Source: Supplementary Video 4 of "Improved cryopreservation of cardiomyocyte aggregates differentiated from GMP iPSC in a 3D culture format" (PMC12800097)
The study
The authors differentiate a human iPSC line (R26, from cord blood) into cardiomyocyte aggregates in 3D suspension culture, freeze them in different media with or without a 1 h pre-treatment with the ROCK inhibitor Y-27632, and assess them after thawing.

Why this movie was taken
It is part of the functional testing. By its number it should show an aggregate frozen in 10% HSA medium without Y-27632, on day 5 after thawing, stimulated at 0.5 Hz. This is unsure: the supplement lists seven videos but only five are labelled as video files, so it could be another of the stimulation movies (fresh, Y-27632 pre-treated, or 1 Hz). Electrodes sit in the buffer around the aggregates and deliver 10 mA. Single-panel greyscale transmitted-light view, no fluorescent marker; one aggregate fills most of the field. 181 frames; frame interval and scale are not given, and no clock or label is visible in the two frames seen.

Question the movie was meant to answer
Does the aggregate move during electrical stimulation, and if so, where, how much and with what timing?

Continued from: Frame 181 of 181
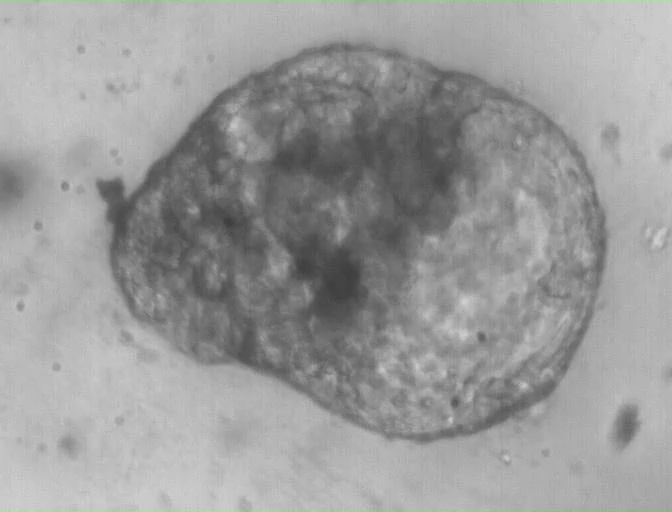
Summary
In an aggregate like this, depolarisation normally opens calcium channels, stored calcium is released, and myosin pulls on actin; gap junctions spread excitation and adhesion junctions pass on the force. The movie shows only the resulting movement. The aggregate twitches five times, with onsets near frames 9, 46, 82, 120 and 158, 36 to 38 frames apart. Each beat shortens in about four frames, peaks five to six frames after onset, is half relaxed at about ten and near rest at about 15. Relaxation probably reflects calcium removal and elastic recoil. The narrow end is squeezed by nearly 2% across its width and lengthens by about as much along the aggregate; the middle shrinks by about half a percent; the broad, translucent end is displaced and its far rim pushed outward. Beats are nearly equal in size, none is missed or added, and the resting shape returns without contracture. Distant particles stay almost fixed, so drift does not explain the movement; specks beside the shoulder follow it.

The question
The aggregate moves. The shoulder of the narrow end is drawn in by about 1% of the aggregate's length, and the far rim of the broad end moves out by slightly less, together within about a frame (compare frames 7 and 14, 43 and 52, 79 and 88, 119 and 125, 157 and 163; recoil by frames 24, 61, 98, 136 and 175). The amount cannot be given in micrometres. The interval averages 37 frames. In the companion Video 5 the same aggregate beats about every 19 frames, and a second aggregate in Videos 2 and 3 shows nearly the same two intervals. That points to a stimulator setting the rhythm, at 0.5 Hz here and 1 Hz in Video 5, with about 18 to 19 frames per second. No pulse is visible, so this remains an inference. The shared aggregates also leave unclear which pair matches which listed treatment: the files for Videos 2 and 3 do not fit their listed descriptions. One aggregate cannot judge the freezing treatment.

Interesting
1. The strongest deformation is in the dense tissue, yet the broad end moves with it and expands slightly. It may lack cardiomyocytes, hold a fluid cavity, or contain muscle too weak to resist the push. I am confident of the outward movement, less so that it is passive. Calcium imaging followed by troponin T, vimentin and connexin 43 staining of the same aggregate would help.

2. Each twitch lasts about eight frames at half height, a little over 0.4 s if the rate is 0.5 Hz, and about the same in Video 5 at twice the rate. Its length may be set by action potential duration and calcium removal, with recoil slowed by soft tissue. Confidence in the duration is good if the inferred frame rate holds, in the cause low; simultaneous voltage and calcium recording with timestamps, compared with unfrozen aggregates, would test it.

3. No extra beats appear during the long rests, although the same tissue can beat twice as fast when driven. The intrinsic pacemaker is probably slower than the pulses, or suppressed by them. Confidence in the quiet rests is good, in the cause moderate. Stopping stimulation, then stepping its rate, would separate these.

